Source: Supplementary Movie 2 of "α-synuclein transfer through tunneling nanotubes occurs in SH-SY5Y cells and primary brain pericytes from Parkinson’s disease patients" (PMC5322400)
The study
The authors film human SH-SY5Y cells and primary brain pericytes from Parkinson's disease patients, and ask whether α-synuclein passes between cells through tunneling nanotubes (TNTs). They define TNTs as thin, actin-containing membrane channels that join two cells, are not attached to the substrate and carry cargo.

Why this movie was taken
It is the control for the α-synuclein films. SH-SY5Y cells stably expressing mCherry alone (red, not fused to α-synuclein) are co-cultured with non-transfected SH-SY5Y cells, which have no red label of their own. Live imaging was done in a Nikon Biostation incubator at 37 °C. Left panel: transmitted light (grey) with mCherry (red) and a white box. Right panel: apparently the boxed area enlarged, red channel only; this layout is inferred from the frames. The printed clock appears to be minutes:seconds and runs from 00:00 to 1569:24 (about 26 h). Frames are roughly 4 min apart, estimated from the clock and frame count. Scale bar lengths are not stated.

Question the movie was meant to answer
Does mCherry alone move from labelled to unlabelled cells, and if so, when, through what kind of contact, and what becomes of it?

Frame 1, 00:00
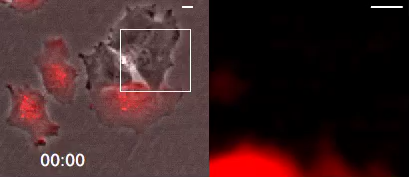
SH-SY5Y neuroblastoma cells crawl and keep touching their neighbours by remodelling cortical actin into lamellipodia, filopodia and, in some cases, TNTs. mCherry expressed alone is a small soluble protein with no known targeting signal, so it should fill the cytosol and could diffuse through any open cytoplasmic bridge. It could also travel inside vesicles, since mCherry keeps fluorescing in acidic, protease-rich lysosomes [PMC3931630]. The control therefore asks whether cells hand over cytoplasmic or vesicular content even without α-synuclein.

At the start, donors and acceptors are already touching. A broad, well-spread mCherry cell abuts unlabelled territory that contains at least two flattened cells with ruffled, spiky edges. In the donors, mCherry is diffuse with brighter granular patches centrally, which could be thicker cytoplasm or loaded lysosomes. A phase-bright ridge runs from the donor's margin between the unlabelled cells; it looks too thick for a TNT and may be a raised cell border or a process lying over them.

The unlabelled cells are almost free of mCherry, except for a faint haze at the ridge's brightest point. That could be mCherry in a donor process, earlier transfer, or autofluorescence or scattered light from thick material. No transfer can be claimed yet; this haze is the baseline for judging later signal.

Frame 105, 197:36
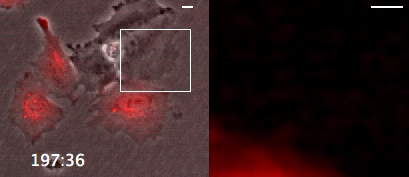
The cells stay in broad contact and keep remodelling their edges for over three hours, yet the unlabelled cells gain no clear mCherry. By about 15–30 min a second raised seam divides the unlabelled sheet, so probably three flat cells meet where the ridge is brightest. The donor below them flattens, and the faint signal at the bottom of the enlarged area is probably its own thin lamella advancing at the contact. The left-hand donors also jostle: the upper one extends, withdraws and re-extends an mCherry-filled process, and touches the unlabelled group without visibly labelling it.

The phase-bright ridge condenses into a granular, rounded body by about 68 min, loses most of its stalk toward the donor, and shifts leftward with the unlabelled cells. The baseline haze leaves the enlarged area with it and stays compact, which argues against free mCherry diffusing into an acceptor; trapped material, autofluorescence or scatter remain possible. The ridge now looks more like raised material at a three-cell junction than a donor process.

As the donors spread, their perinuclear mCherry resolves into puncta, favouring vesicles, probably lysosomes, over thick cytoplasm alone.

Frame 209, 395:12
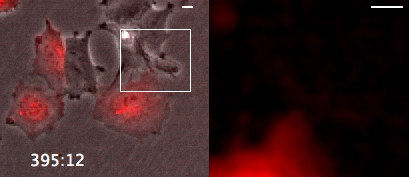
The donor below the acceptors now probes them actively, but its mCherry stays within its own protrusions. It raises a bright-tipped knob at its upper margin by 266:00, drives it out as a large lobe against the unlabelled cell by 281:12, and withdraws most of it by 296:24. Knobs return at 357:12 and 364:48, and by 395:12 a broader wedge of mCherry-filled cytoplasm reaches into the contact. The tips probably look bright because ruffled, thick cytoplasm holds more mCherry. No separate spot remains in the acceptor, so the knobs were probably reabsorbed rather than handed over.

The unlabelled cells meanwhile lose their flat, spread shape. One folds into dark ridges with a blunt process, and a trace barely above background follows its fold from about 258:24. It is far weaker than the donor's protrusions and appears as the cytoplasm thickens, so autofluorescence or scatter is likelier than transfer. Another cell narrows and opens a gap from its neighbours, yet shows no mCherry along a long border with the upper-left donor. Touching membranes alone are evidently not enough for clear transfer.

The phase-bright body re-enters the enlarged area with its compact haze, supporting signal tied to that body, though its source remains unresolved. No TNT can be identified.

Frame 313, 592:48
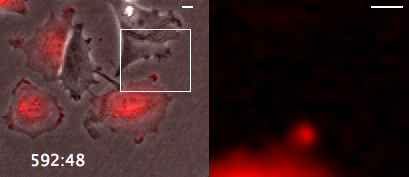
The main contact breaks: the unlabelled cells pull off the donor below them, trailing thin strands, probably retraction fibres, at 425:36, and a clear gap is open by 463:36. They leave without detectable mCherry, so roughly seven hours of close contact has not visibly labelled them.

The donor goes on ruffling its freed edge. Knobs swell and disappear along it at 524:24 and 562:24, and at 592:48 a brighter, phase-dark one stands out on a short protrusion. It ends in the open gap, and similar tips arise on the donor's far side and on other donors, so this looks like cytoplasm-filled edge activity rather than delivery.

The unlabelled cell between the donors narrows. The straight dark strand between it and the lower donor at 592:48 resembles a TNT but is a free object: it enters from the edge of the field at about 448:24, passes the left-hand donor, and lodges against these two cells, pivoting as a unit. It was not drawn out by either cell and carries no visible mCherry, so it is probably a drifting fibre and should not be counted as a connection.

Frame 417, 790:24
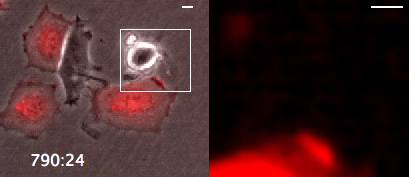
The unlabelled cell above the lower donor abruptly rounds up: it is still spread and spiky at 760:00, pulls in its edges from about 782:48, and by 790:24 is a compact, phase-bright ball. This is probably mitotic rounding, in which cells dismantle adhesions and stiffen their actin cortex, though detachment or death would look similar until it divides, respreads or breaks up.

Rounding thickens the cytoplasm, so dilute cytosolic mCherry should become easier to see, yet the ball shows none. The only signal away from the donor is the compact haze, back in the enlarged area with the phase-bright body, which has travelled with this cell and is probably attached to it. The equally bright ball lacks such haze, which weakens scattered light as its source.

The donor's knob collapses within four minutes, by 596:36, and others rise and fall along its edge before it raises a bright ruffle facing the ball, still continuous with its own cytoplasm. The free fibre stays lodged between this donor and the neighbouring unlabelled cell, tilting as they move and changing its apparent length, without visible mCherry. It therefore says nothing about a TNT between them.

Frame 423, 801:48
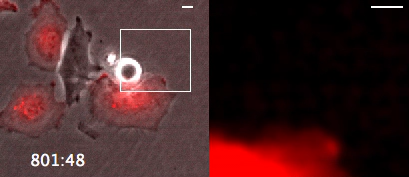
The unlabelled cell finishes rounding and loses much of its grip on the substrate. Its uneven outline becomes a smooth, phase-bright sphere by 794:12, the thin strands around it largely disappear, and it drifts steadily onto the lower donor's upper edge. Remaining adhesions or tethers probably pull it there, though a loosely held cell could also be displaced passively. The smooth surface without obvious blebbing fits mitotic rounding better than apoptosis, but it has not divided.

The phase-bright body travels beside it, and the compact haze leaves the enlarged area with that body, strengthening their link.

The donor's ruffle peaks at 794:12 and collapses by 798:00 into dimmer, continuous lamella, while another ruffle persists where the free fibre rests on its edge. At 801:48 mCherry brightens beneath the sphere's lower rim, probably because donor cytoplasm lies under or against it, perhaps with some lensing by the sphere. The rest of the sphere stays dark, so this overlap is not evidence of transfer.

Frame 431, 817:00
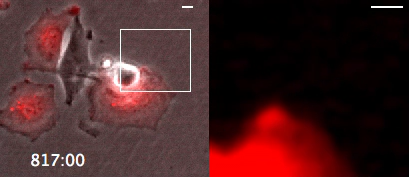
The lower donor now pushes its lamella up around the flank of the rounded, unlabelled cell, probably by actin-driven ruffling where the sphere settles on it. Its margin is low at 809:24, rises as a broad sheet at 813:12, and by 817:00 ends in a brighter, probably thicker tip beside the sphere. This tip remains continuous with donor cytoplasm, and mCherry dips where the sphere sits, so the donor is wrapping around its neighbour rather than visibly filling it. A faint plume over the sphere at 805:36 is gone by 809:24 and is not evidence of transfer.

The sphere loses its even outline only at 817:00, becoming flattened and irregular. It may be leaving mitotic rounding or being deformed by the donor; no cleavage furrow or pair of daughters is visible.

The upper-left donor meanwhile gathers mCherry-rich cytoplasm into a knob at the far tip of the other unlabelled cell, a contact to follow, but not yet transfer. Between that cell and the lower donor there is still only the lodged, unlabelled fibre.

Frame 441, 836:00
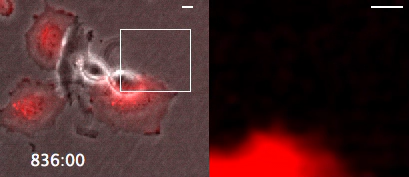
The rounded unlabelled cell divides, confirming that its rounding was mitotic. It is still one irregular cell at 820:48, but by 828:24 two smaller, phase-bright cells lie side by side, so cleavage took less than about eight minutes. By 836:00 both have lengthened into spindle shapes that meet at a narrow point, probably daughters respreading while still joined by a midbody. Such a bridge between sisters can resemble a TNT but comes from incomplete abscission.

Neither daughter shows clear mCherry of its own. One sits over the donor, so its overlap cannot be read as content; the other lies largely clear and stays dark. A small mCherry-containing body between them at 828:24 and 832:12 is no longer distinct at 836:00, and is probably a donor ruffle squeezed up there.

The donor's lamella splits into two bright tips at 820:48, then withdraws to a faint spike by 828:24, leaving no separate spot behind. The upper-left donor likewise flattens its knob, so that contact delivered nothing visible.

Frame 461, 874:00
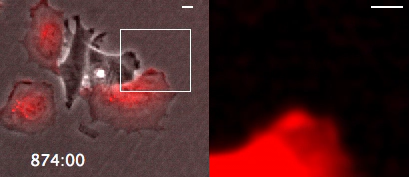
The two daughters flatten back onto the substrate as they leave mitosis, rebuilding adhesions and lamellae. Their bright, rounded profiles are already fading at 843:36, and by 866:24 they form a darker, spread group whose border is hard to trace, so abscission cannot be judged. The daughter nearest the donor pushes out a thick, ruffled lobe by 866:24–874:00. This lobe is clear of the donor and shows no mCherry, a cleaner test than when the cell lay over it: this exposed cytoplasm gained no detectable label.

The donor retakes its freed edge. A small rise at 851:12 becomes a bright knob on a dim stalk at 855:00, moves outward, and fades by 866:24. A broad lamella with a thicker, brighter tip then advances toward the daughter's lobe by 874:00. The knob looks detached only because its stalk is thin. Similar knobs come and go at other donor margins, favouring ruffling over delivery.

The phase-bright body becomes more compact and refractile, perhaps a rounded fragment or debris, among the unlabelled cells.

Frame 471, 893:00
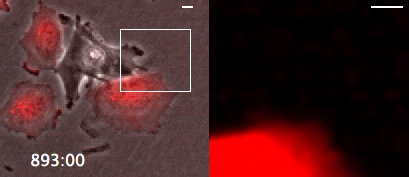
The daughter beside the lower donor completes much of its respreading while the donor gives ground. By 889:12 its thick lobe has thinned into a broad lamella with dark ruffles at its tips, and by 893:00 a fine process runs along the donor's upper margin. The exposed lamella still shows no mCherry, though such thin cytoplasm would reveal only a strong gain.

The donor's bright tip moves outward at 877:48 and is reduced to a small spot on its side margin at 881:36. That spot is gone by 889:12, leaving a low, smooth edge. It stays at the donor's rim and never appears in the daughter, so it was probably a collapsing ruffle.

A gap widens between the other unlabelled cells and this donor, and by 893:00 it uncovers the free fibre that was lodged there before the division. The fibre carries no visible mCherry and is not a new connection, so no TNT candidate crosses this gap. The phase-bright body loses refractility within a rounded outline, perhaps flattening onto, or being engulfed by, an unlabelled cell.

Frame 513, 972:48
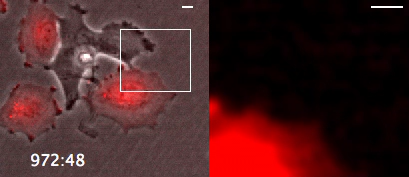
The daughter beside the lower donor finishes respreading and regains polarity, probably through Arp2/3-driven actin assembly at its front. By 934:48 it has a broad lamella with a ruffled edge facing open substrate, while its side toward the donor pulls into a smooth, concave arc, the shape of a margin under tension between adhesion sites. A gap opens beneath the arc, leaving only narrow contact at its corner. The exposed lamella now fills much of the enlarged area and stays dark, again within the limits of thin cytoplasm.

The donor answers with short-lived protrusions: a peak and a flank knob at 919:36, a broad wedge reaching the daughter at 934:48, then withdrawal by 946:12. A new knob at 972:48 touches the arc but joins donor cytoplasm.

The free fibre still lies between the other unlabelled cell and the donor without mCherry along it. A faint speck nearby at 972:48 may be a donor tip and is worth following. The phase-bright body turns refractile again, weakening my suggestion that it was flattening.

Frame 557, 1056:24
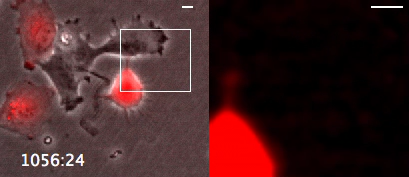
The lower donor rounds up, probably to enter mitosis, and its narrow contact with the daughter becomes a thin mCherry-containing bridge. At 1041:12 the donor is still spread, with a pointed peak of mCherry reaching the daughter's corner; this neck narrows at 1052:36, and by 1056:24 the donor's body is compact and bright, fringed by fine radial threads that are probably retraction fibres. The brighter mCherry fits cytoplasm gathered into a thicker cell. Detachment or death remains possible until it divides or respreads.

The bridge is the first real TNT candidate. It spans open space to the daughter's smooth lower margin and carries faint mCherry with a small swelling near that end. Donor retraction drew it from the existing contact; cells moving apart is one of the two recognised routes to TNTs [PMC13237313], but a retraction fibre would look similar, and neither substrate attachment nor an open end can be judged. The swelling lies at the margin, and the daughter beyond stays dark, so mCherry has entered the bridge without demonstrated transfer.

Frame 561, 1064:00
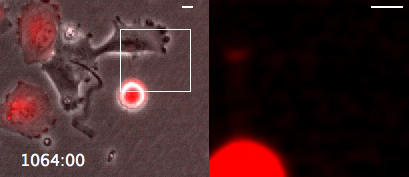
The rounding donor stretches its bridge to the daughter, and mCherry collects inside the daughter's outline for the first time. At 1060:12 the bridge is longer and still labelled, flaring into a wedge just beyond the daughter's lower margin. By 1064:00 a compact patch lies slightly deeper, while the bridge has faded to traces. It has probably thinned, drained or broken as the donor pulled away.

This is the first credible transfer candidate, but the patch could be a torn donor tip lying on or under the daughter. Free mCherry entering its cytosol should spread within seconds. A patch that stays compact is better explained by membrane-bound material, such as a vesicle or pinched-off donor fragment. Its persistence and movement with the daughter will be the test.

The donor becomes a smooth, phase-bright sphere and loses its visible radial threads, fitting mitotic rounding, although it has not divided. Its withdrawal exposes the whole free fibre, one kinked, unlabelled strip that had lain partly along the donor and now stays behind without it, confirming that it was no process of either cell.

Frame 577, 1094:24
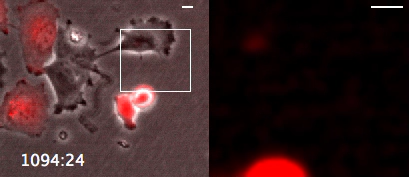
The donor divides, confirming mitosis: still round at 1079:12, it is elongated at 1086:48, and by 1094:24 two mCherry-rich daughters lie side by side, one already stretching while the other stays round.

Its bridge outlasts 1064:00. It sinks close to the detection limit, then shows as a beaded mCherry line at 1086:48 and a weaker trace at 1090:36, leading to the recipient below the patch. The patch was therefore probably still tethered to the donor until cytokinesis. By 1094:24 no trace remains and only a short spike projects from the unlabelled cell's lower margin, so the tether has probably snapped or drained.

The transferred-material candidate passes its first test. It dims and changes shape through 1086:48, but by 1094:24, as the bridge vanishes, it is a brighter, rounder spot lying deeper, over the recipient's thick central body. This favours uptake, perhaps of a vesicle or torn donor tip carried inward by dynein, although retrograde actin flow could drag a surface fragment similarly. The rest of the recipient stays dark, arguing against substantial free mCherry entry.

The recipient also moves off, thinning its trailing connection to the unlabelled group into an mCherry-free strand.

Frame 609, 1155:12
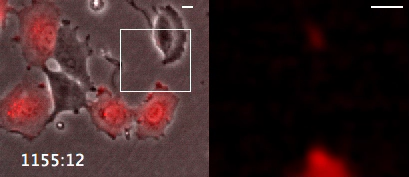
The unlabelled recipient crawls away with its mCherry, strengthening the case for transfer. By 1117:12 it has a crescent shape, with a ruffled front facing open substrate and a smooth, concave rear, and its tail comes free of the unlabelled group between about 1124:48 and 1132:24, then swings outward without visible mCherry. The spot moves and turns with the cell, staying along the inner edge of its thick body near the rear margin. An hour without spreading argues against free cytosolic protein and favours a vesicle, probably endolysosomal, or an engulfed donor fragment, although a fragment stuck to the surface cannot be excluded.

The donor's daughters respread, and their mCherry dims as they flatten. They remain joined by a narrowing contact, and the left one reaches the unlabelled group without labelling it. The right one repeatedly raises bright-tipped protrusions, but open space separates them from the recipient, so no new delivery occurs.

The phase-bright body leaves the group by 1147:36, so it was probably loosely attached, not engulfed.

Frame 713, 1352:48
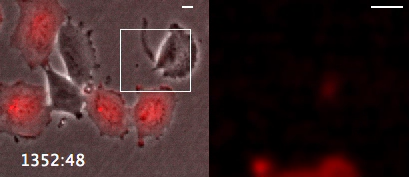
The recipient turns back, docks against the donor's right-hand daughter and then pulls off, keeping its single mCherry spot. It narrows into a spindle by 1185:36, builds a ruffled front facing the donor by 1223:36, and by 1254:00 is compact, very close to the donor's edge and trailing a long, mCherry-free tail. By 1284:24 its ruffles face away while its lower end abuts the donor's margin. They part at about 1318:36–1326:12, with thin strands briefly between them, and by 1352:48 it has spread a broad lamella with a straight rear edge. This probably reflects actin assembly switching sides, perhaps by contact inhibition of locomotion.

The spot follows these turns, staying close to the thick body and usually toward its rear. Nearly five hours after first appearing, it remains compact. This favours a retained vesicle, probably endolysosomal, although an adherent fragment remains possible. Its peak dims at the end, but it blurs without losing summed signal, so focus is likelier than degradation.

The strands are a second, weaker test of a retracting contact: no mCherry is visible along them and no second spot follows. Drawing out a contact is therefore not enough by itself. The free fibre between the other unlabelled cell and the donors floats away at 1174:12–1189:24.

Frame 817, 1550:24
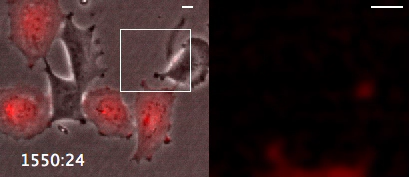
The recipient retains its single mCherry spot, now about eight hours after it first appeared, while crawling away with a ruffled front and a smooth, concave rear. As the cell pivots and reshapes, the spot travels with it, staying along the thick body near the rear. Its peak is high around 1383:12, falls by about a third around 1400–1425 min, returns by 1436:24 and dips again around 1460–1475 min. Its summed signal fluctuates without net decline, and the spot blurs as it lies under the dark cell body, so focus or changing cell thickness explains this better than degradation. A retained vesicle, probably endolysosomal, still fits best, although a surface fragment cannot be excluded.

The donor's right-hand daughter touches the recipient's lower edge around 1383:12–1421:12 and its tapered rear corner until about 1444:00, and later raises a broad ruffle that is mostly withdrawn by 1550:24. No second spot follows, so renewed contact again delivers nothing detectable. The recipient's trailing process swings freely and nearly vanishes at 1520:00, so it is not anchored to the substrate. It could be a lifted tail or an adhering free fibre, and it stays mCherry-free.

The other unlabelled cells remain dark despite lasting donor contact. Transfer thus appears rare and contained, with no sign of cytosolic spread.

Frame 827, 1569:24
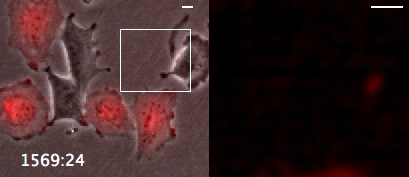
The recipient ends the movie still holding its single mCherry spot, about 8.4 hours after it first appeared. As the cell edges away from the donor and its tapered rear corner draws in, the spot shifts with it and elongates along the taut rear margin. Cargo pressed into that margin, or more than one vesicle, could look like this, as could an adherent fragment, so neither uptake nor a lysosomal fate is proven.

The donor's right-hand daughter ruffles brightly toward the recipient at 1565:36, then flattens by 1569:24, leaving no second spot. Another mCherry-rich tip lies at the other unlabelled group's lower corner, probably a neighbouring donor's ruffle, and the cells there remain dark.

mCherry alone therefore probably can be handed over, once here, after a thin bridge formed as a donor withdrew to divide. The transfer was compact, without detectable cytosolic spread, so α-synuclein seems unnecessary for it, although the bridge was never shown to be an open TNT.

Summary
SH-SY5Y cells crawl, touch and separate by remodelling actin, and their mCherry stays almost wholly within donor cytoplasm. For about seven hours, unlabelled cells border a donor without gaining clear mCherry, then pull away by 463:36. Donor ruffles and knobs repeatedly swell against neighbours and collapse, leaving nothing behind. A straight strand between one unlabelled cell and this donor looks like a TNT, but it drifts in at 448:24 and floats off after 1174:12, so it is a free fibre.

One unlabelled cell rounds up by 790:24 and divides by 828:24. The daughter that respreads beside the donor stays dark. The donor then rounds, and its contact with that daughter thins into an mCherry-containing bridge (1056:24). The bridge stretches at 1060:12, and a compact patch lies within the daughter's outline at 1064:00. Traces of the bridge last until 1090:36. By 1094:24 the donor has divided, the bridge is gone and the patch is a rounder spot over the recipient's central body. The recipient crawls, turns and detaches from its group, keeping the spot until 1569:24, 8.4 hours after it appeared. No clear cytosolic spread or second spot appears.

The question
The movie answers this partly. mCherry alone probably moves once, along a thin bridge drawn out as the donor rounds: it enters the recipient's outline at 1060:12–1064:00 and is separate from the donor by 1094:24. The label stays compact and travels with the recipient (1094:24–1569:24), fitting a retained vesicle or engulfed donor fragment.

The bridge is only a TNT candidate: its actin, substrate attachment and open end were not tested, and a retraction fibre could leave the same fragment. In other cells, vesicles shed from broken retraction fibres are taken up by neighbours [PMC9817827]. Surface adhesion is not excluded. The spot is about as faint as the unexplained haze at 00:00 and 790:24, so calling it mCherry rests mainly on its continuity with the bridge. Its summed signal shows no net decline from about 1094 min to the end, so there is no sign of degradation, but lysosomal fate cannot be judged.

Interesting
First, transfer coincides with the donor's mitotic rounding, whereas hours of broad contact deliver nothing clear. Retraction may draw contacts into bridges that transfer or shed cargo, but it is not enough alone: the recipient later pulls off a donor daughter, with thin strands between them (1318:36–1326:12), and gains no second spot. The timing is clear, but causation is uncertain from one event. Compare transfer per contact in cycling and arrested donors, adding actin and membrane markers.

Second, the bridge contains mCherry and leaves traces for about half an hour, yet the recipient's cytosol shows no clear gain. The connection may be closed, or the recipient may bite off or engulf a donor tip. I am moderately confident that bulk mixing did not occur; the recipient's body later lies only slightly above background, no more than a thick unlabelled cell did earlier, so a small gain would be missed. Test with a photoactivatable cytosolic protein, a donor membrane dye and correlative electron microscopy.

Third, the spot usually stays near the thick body's rear through turns and lasts over eight hours. It could be a long-lived endolysosome or rear-held surface debris. Persistence is well supported; identity is not. Label lysosomes, take z-stacks and quench or strip surface material.

